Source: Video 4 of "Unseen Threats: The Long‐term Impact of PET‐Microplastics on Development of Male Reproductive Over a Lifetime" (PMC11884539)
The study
Male C57BL/6N mice ate feed with or without microplastics ground from PET water bottles (5 mg per week) from 5 to 34 weeks of age. The authors then examined the testis, epididymis, testosterone, sperm and testis gene expression.

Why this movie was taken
It belongs to a set of six videos comparing sperm movement in control (CON) and microplastic-fed (PET) mice. The printed label, CON (1), indicates control sample 1. The label is absent from the last frame, so it is unsure whether the whole file is one control recording. The sperm appear to come from the cauda epididymis, as for the sperm counts. Brightfield microscopy, single panel, no stain or fluorescent marker. Videos were taken with 10× and 40× objectives; which one was used here is not stated. Printed scale bar 30 µm, though the sperm look short against it for mouse sperm, so treat it with caution. Frame interval and real duration are not given.

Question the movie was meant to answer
How do sperm from this sample move, for comparison between the two groups?

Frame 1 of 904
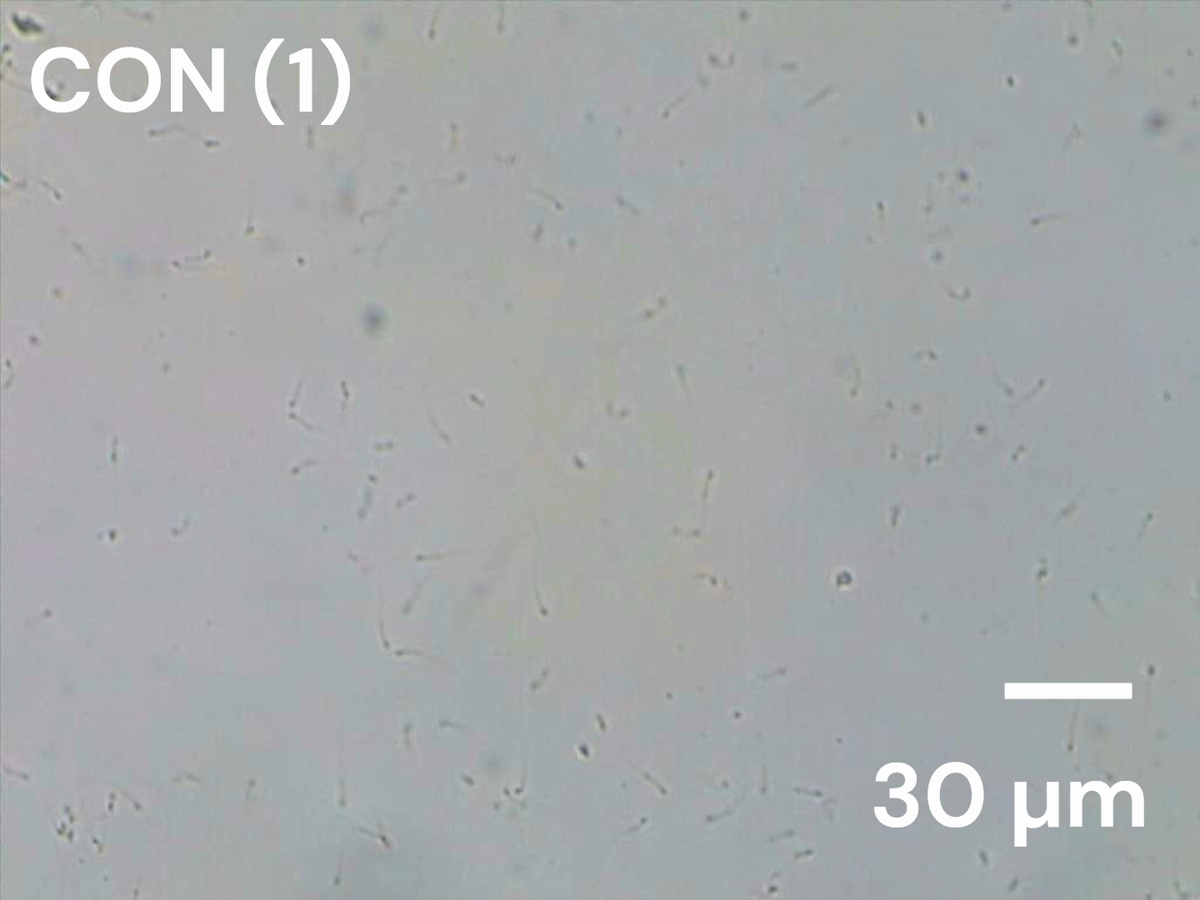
Mouse sperm, probably released from the cauda epididymis, lie scattered in fluid, each cell built to move itself. The head carries condensed DNA and the acrosome. Behind it, the midpiece is wrapped in mitochondria, and a long flagellum contains the 9+2 axoneme, where dynein motors use ATP to slide microtubules and bend the tail. In mice, sperm mature through the epididymis and are stored nearly quiescent in the cauda; on release, bicarbonate and calcium raise cAMP and PKA activity, and the beat starts. Glycolysis along the principal piece supplies much of the ATP. The comparison asks whether eating PET fragments for months impairs this machinery; this sample is labelled as an unexposed control.

The sperm are mostly dispersed as single cells pointing in all directions, so no shared heading is evident. Dark heads trail straight or gently curved tails, and some cells sit close together, as in the pair whose heads nearly touch. Many tails seem short, probably because the thin distal flagellum lacks contrast or leaves focus; the heads also look too small for the printed bar. Compact dots could be sperm seen end-on, detached heads or other particles. A bent tail may be beating or immobile, so motility cannot yet be judged.

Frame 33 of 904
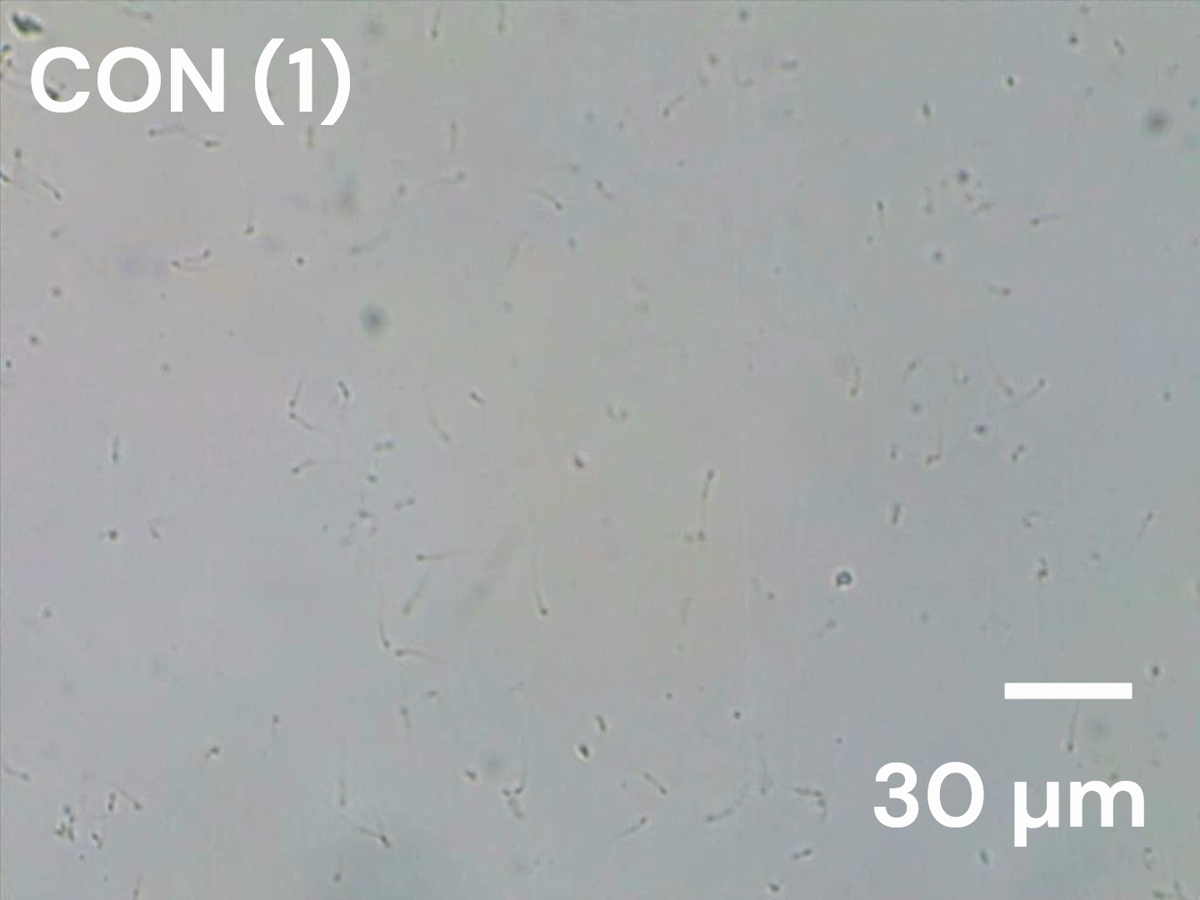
The sample holds two populations: some sperm are swimming or flexing, while many are not moving. In several cells the tail bends differently from moment to moment, as expected when axonemal dyneins are cycling on ATP. One sperm near the centre alternates between a streak and a compact dot while it climbs by about half a visible body length, and it is almost invisible at this instant, so it is probably rolling or tilting through the focal plane as it swims. This supports reading some of the dots as sperm seen end-on. Nearby, a cell keeps changing shape in almost the same place, so its beat yields little progress, perhaps because it is stuck or lightly tethered. Other swimmers have likewise shifted by only about half a body length, each on its own heading, because the interval is short.

Many neighbours keep both position and tail curve throughout, so bulk flow cannot explain the movement. A sperm stuck only by its head should still whip its tail if its motor works, so these cells are probably quiescent, damaged or dead, though being stuck along their length is possible. Without a frame interval, speed cannot be measured.

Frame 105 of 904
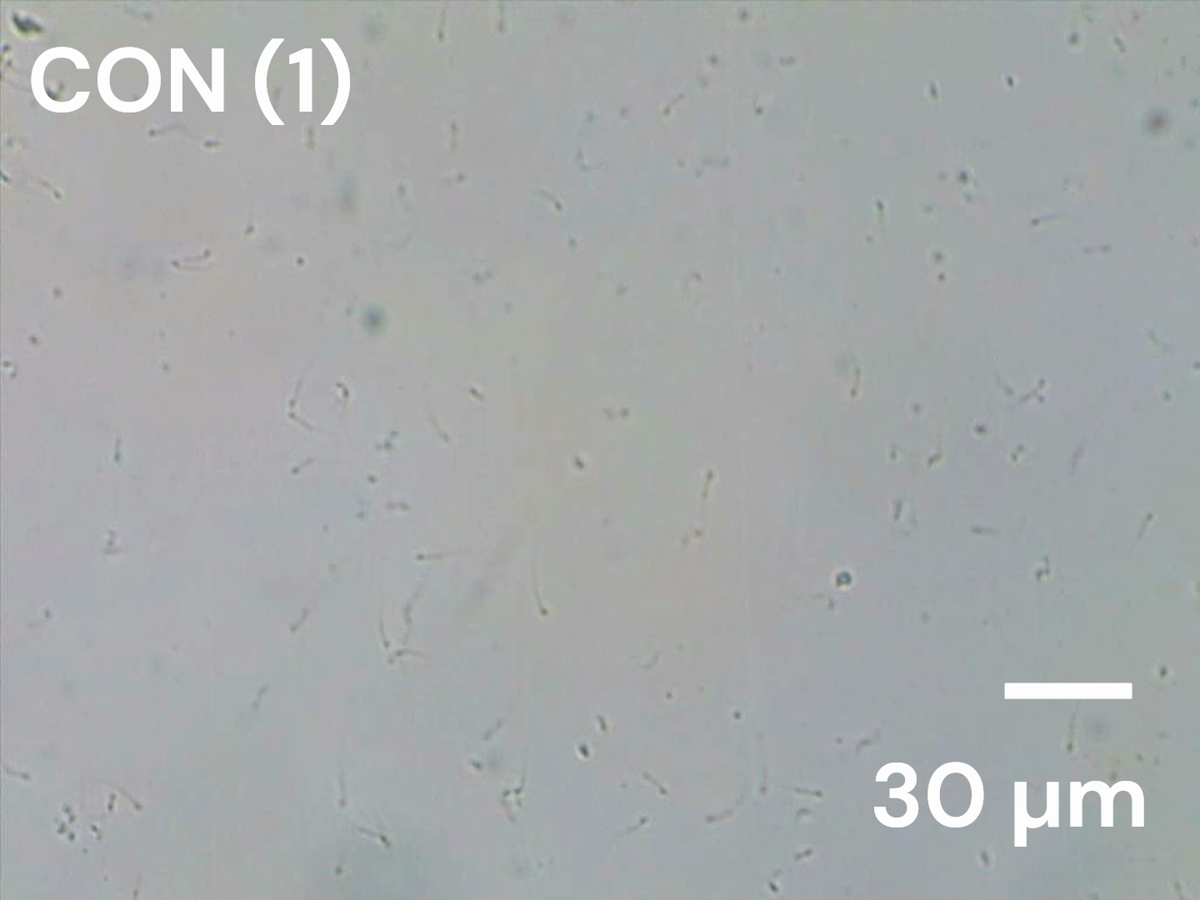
The same two populations persist, and the swimmers now show clear progressive motility: about twenty are under way in the field at once, each gaining about one or more visible body lengths on its own heading. Below the left-hand group, one sperm climbs toward the group while another descends from it, and the two meet almost head-on and pass each other. What looks like a single long-tailed cell there is really these two sperm in line, drawing apart. Opposite headings in the same strip of fluid, beside immobile neighbours, mean self-propulsion rather than drift, and neither sperm was stopped by the other, although they may have passed at different depths.

Other sperm spend their beat without travelling. The flexing cell near the centre switches between a short streak and a pair of dots at almost the same spot, returning to the same shape about every 12 frames, and another bends just as rhythmically beside the tail end of a motionless sperm. Such regularity points to a working axoneme, so something other than motor failure, probably adhesion to the glass or a neighbour, may hold them. The paired dots may be the head and a tail bend crossing focus.

Many motionless sperm keep the same tail curve, making a brief pause less likely, but quiescence and death remain indistinguishable without a viability stain.

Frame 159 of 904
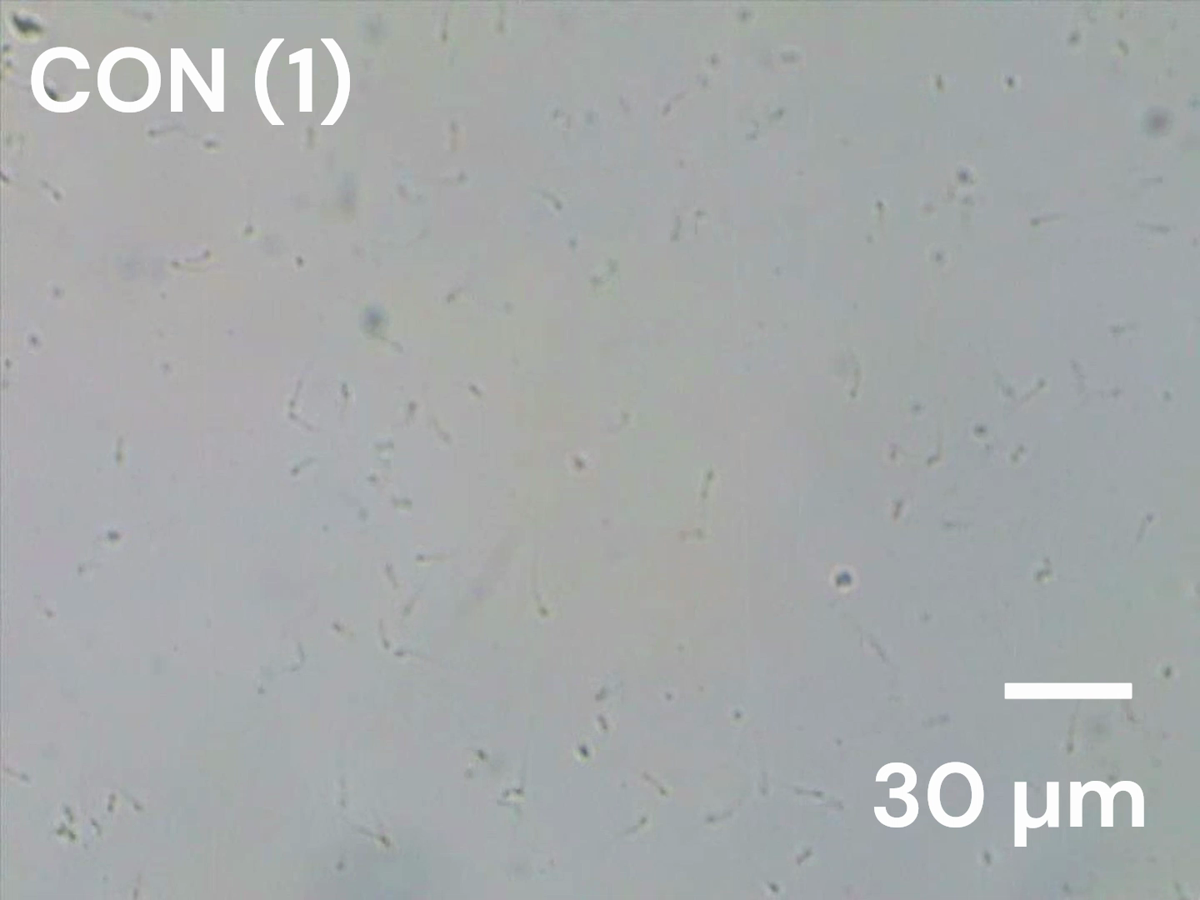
Motile sperm keep crossing the field while the stationary ones stay put, so the sample shows no obvious loss of motility. Below the left-hand group, the descending sperm meets a second climber, the two overlap as an X, and by the end of the interval they are drawing apart along the same oblique line. They probably keep their original headings, so a close encounter again fails to stop either cell, though a difference in depth would make passing easy. Nearby, one swimmer climbs past the stationary pair at the bottom of the group and over a motionless long-tailed neighbour, while another turns away to the side.

Confined cells still spend energy without travelling. The central sperm keeps changing shape on one spot, and another flexes beside its motionless neighbour. Bends that form and relax on a regular rhythm imply that dynein activity is switching across the axoneme.

The immobile sperm keep their tail curves. In demembranated sperm, ATP loss locks dyneins in rigor and freezes the tail's shape; that could apply here, but quiescence or adhesion would look similar.

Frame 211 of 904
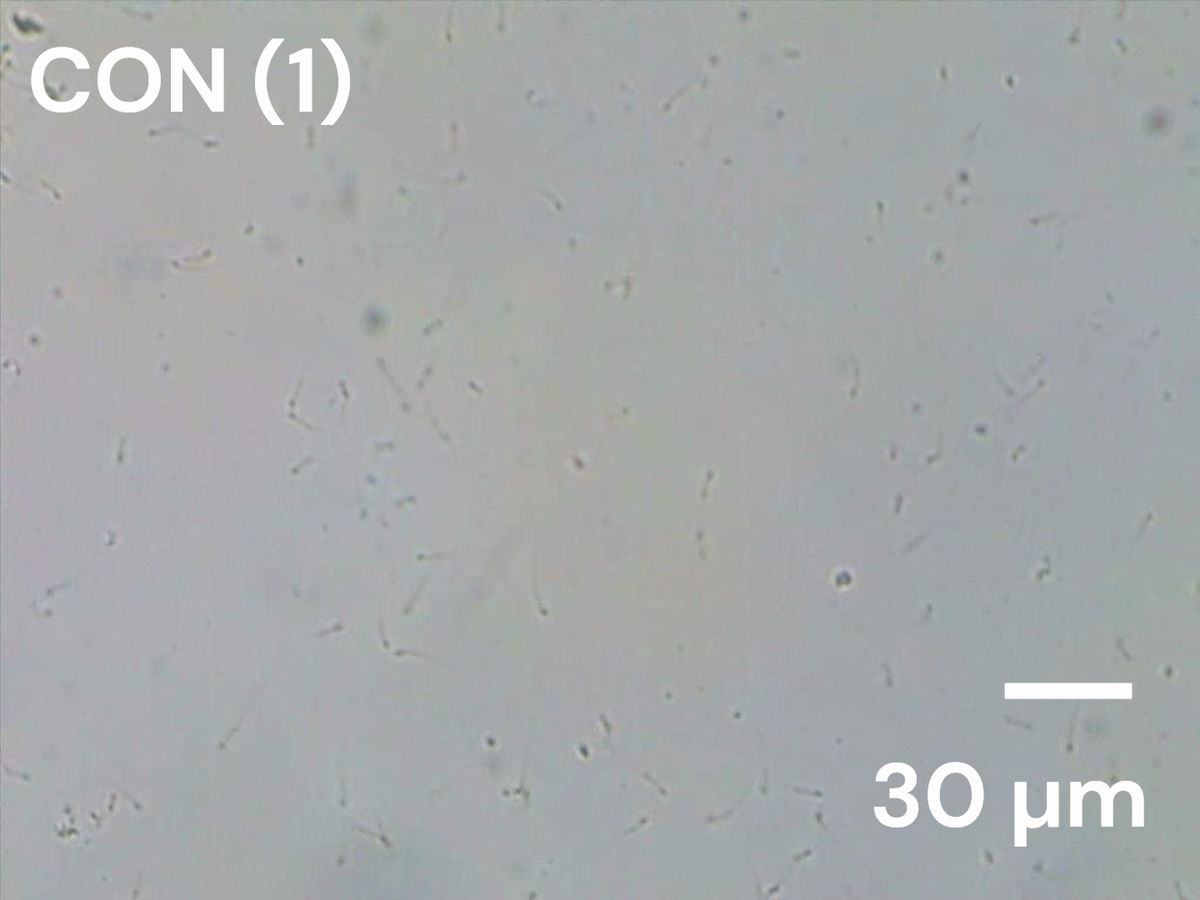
Swimming continues with no visible decline, and just above the centre a travelling sperm runs into one that is beating in place. The resident sperm bends and straightens within roughly one body length, as a streak, a hook and separate dots. A swimmer approaches obliquely from the upper side, meets it, and the two overlap, so the tight U at the end may belong to either cell or to both. The resident's deep, repeated bends show working dyneins; similar lopsided bends occur in hyperactivated mouse sperm, where calcium entry through CatSper makes the beat asymmetric, but a held head or a turn could produce the same shape. Whether the newcomer has been caught or is only passing is not yet clear.

At the left-hand group, a sperm arches and then straightens beside a motionless neighbour, which keeps its own shape. The upper cell of a close pair at lower centre has swum away downward while its partner remains, so proximity alone does not trap sperm. The central cell and the one beside the motionless tail still flex in place, and most immobile cells are unchanged.

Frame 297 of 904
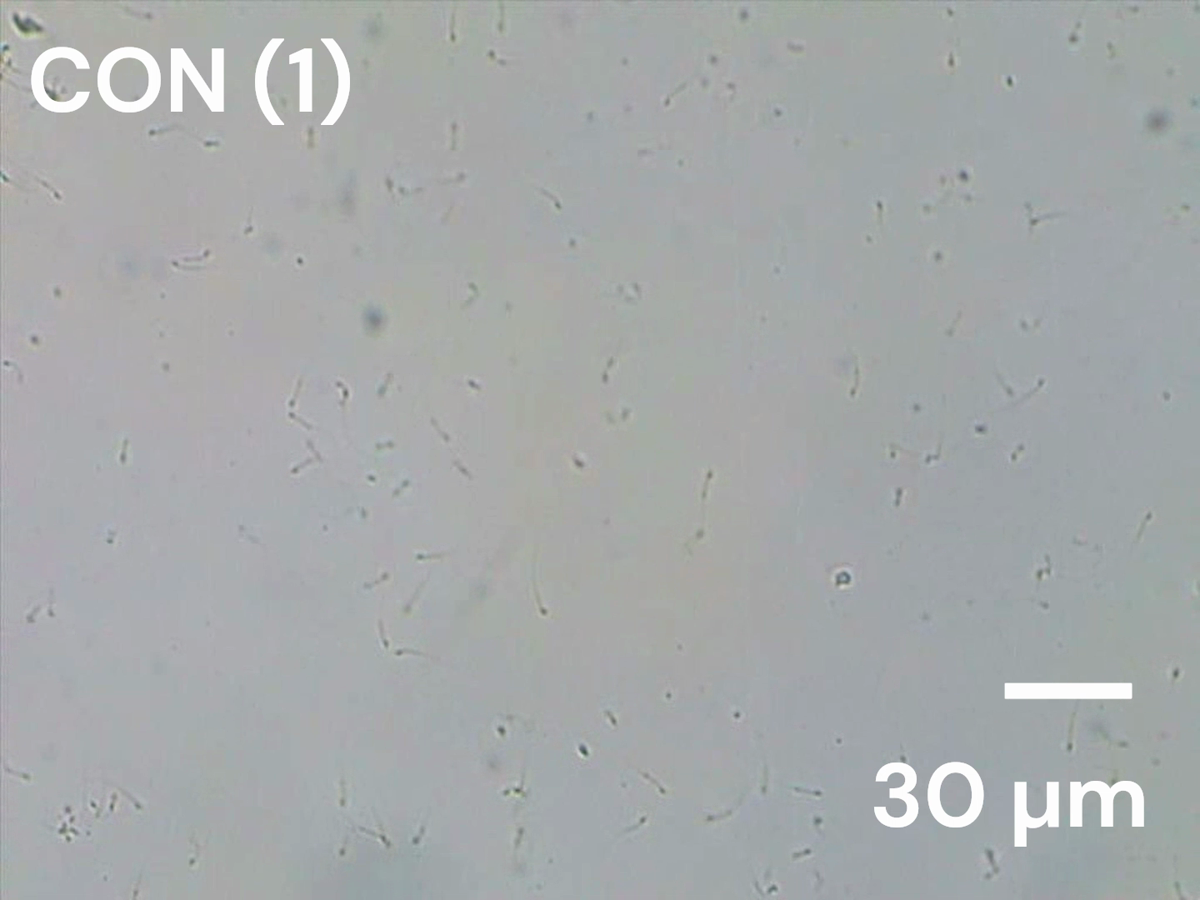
The overlapped pair just above the centre separates: one sperm stays and the other swims off downward, so meeting a neighbour did not trap it. From about the middle of the interval the departing sperm emerges below the other and gains about one visible body length, bending and straightening as it goes; which of the two was the earlier newcomer cannot be told. The sperm that stays changes from U to streak and separate dots, then back to a U-like shape. Just beyond the departing cell, the central sperm also alternates between dot, streak and U without leaving, on a regular rhythm of about 12 frames. Repeated bending in place means that ATP is still usable. Tethering could hold these cells, as could an asymmetric beat driving very tight circles.

In the left-hand group, one sperm hooks its tail beside fixed neighbours, while a newcomer arrives next to another cell and forms a V with it. Elsewhere swimmers cross the field on different headings, and most stationary cells keep their tail curves, so this control sample remains mixed, with no visible overall decline.

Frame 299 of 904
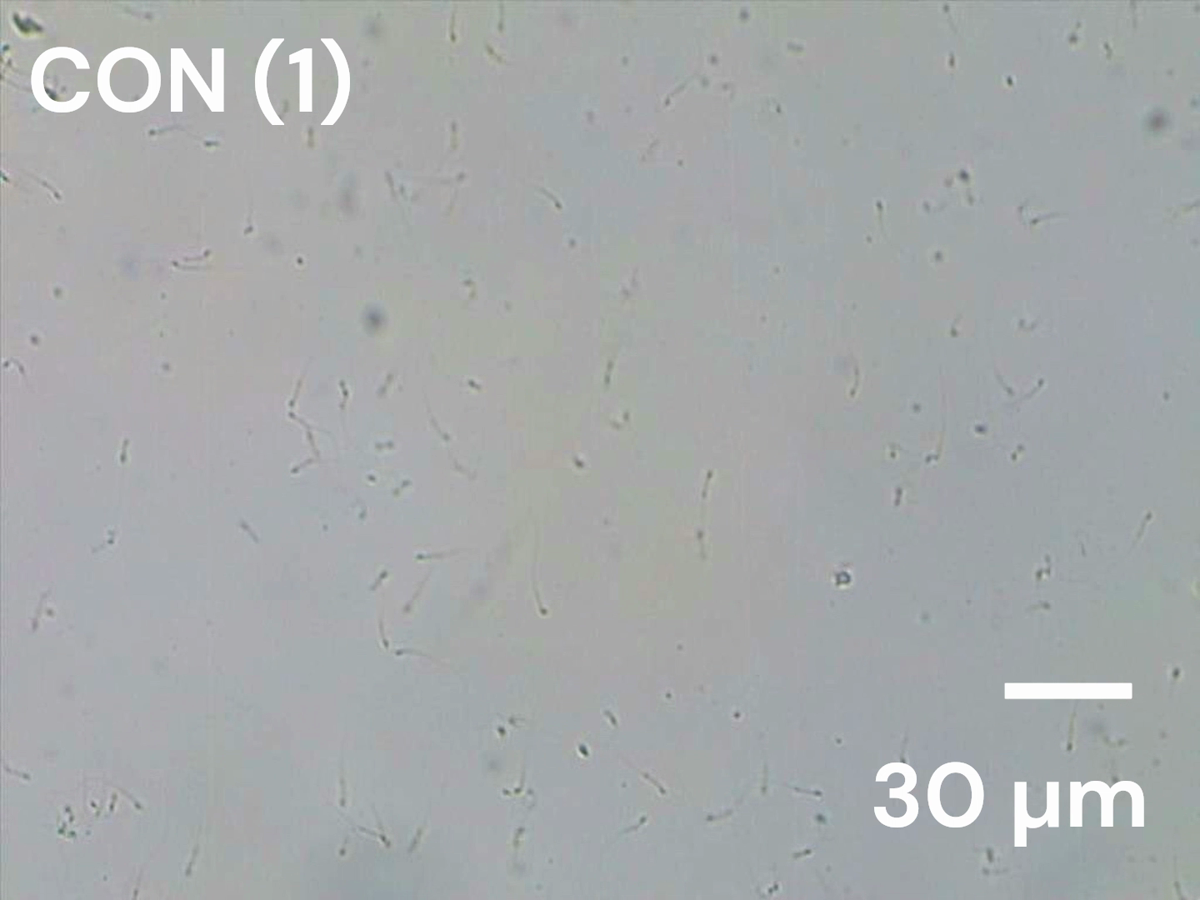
Two frames are enough for the beating sperm to change shape but not to travel far, so this step catches flagellar bending with cell identity fairly secure. The deep-bending cell above the centre opens from its U into a faint, straighter streak, while the central cell goes from separate dots to a shallow U. The sperm at the tail end of the motionless cell swings its own tail from a sideways bend to nearly straight. All three keep their places, so bending in one spot is now better supported than successive cells passing through.

A bend can relax this quickly when dynein activity switches across the axoneme, although rolling through focus could contribute. The descending sperm between the two extends into a streak, a step too short for its travel to show. Stationary neighbours keep their positions and curves; some of their tails also look longer, so newly visible tail length alone is probably image clarity, not motion.

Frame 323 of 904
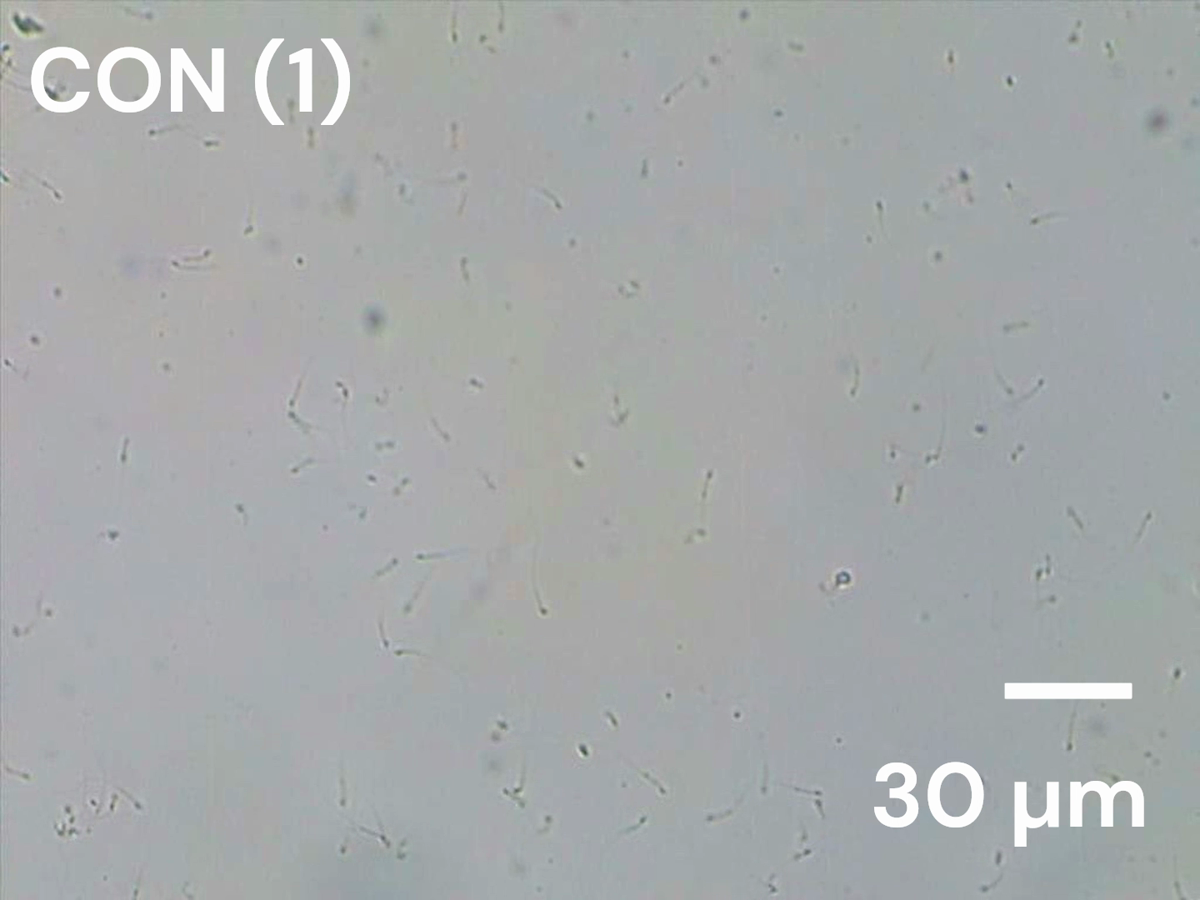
The third sperm, between the two deep-bending cells, keeps descending on its earlier heading until it overlaps the central cell. Its pace, about half a visible body length over this interval, is typical of the swimmers here, so its bends do give net thrust and nothing marks it as weak. The central cell has not left; the two now form crossed and T-like shapes.

The upper cell cycles between streak, dots and U with almost no advance. The sperm at the motionless cell's tail end hooks, swings sideways, straightens and hooks again, each time to the same side, so its dyneins are driving a repeated, lopsided beat rather than one relaxation. One whole cycle takes about 15 frames, so the sampled pictures do resolve it.

One sperm leaves the left-hand group while others arrive, including one beside the round particle on the right. Most stationary cells keep their curves, so activity remains mixed but sustained.

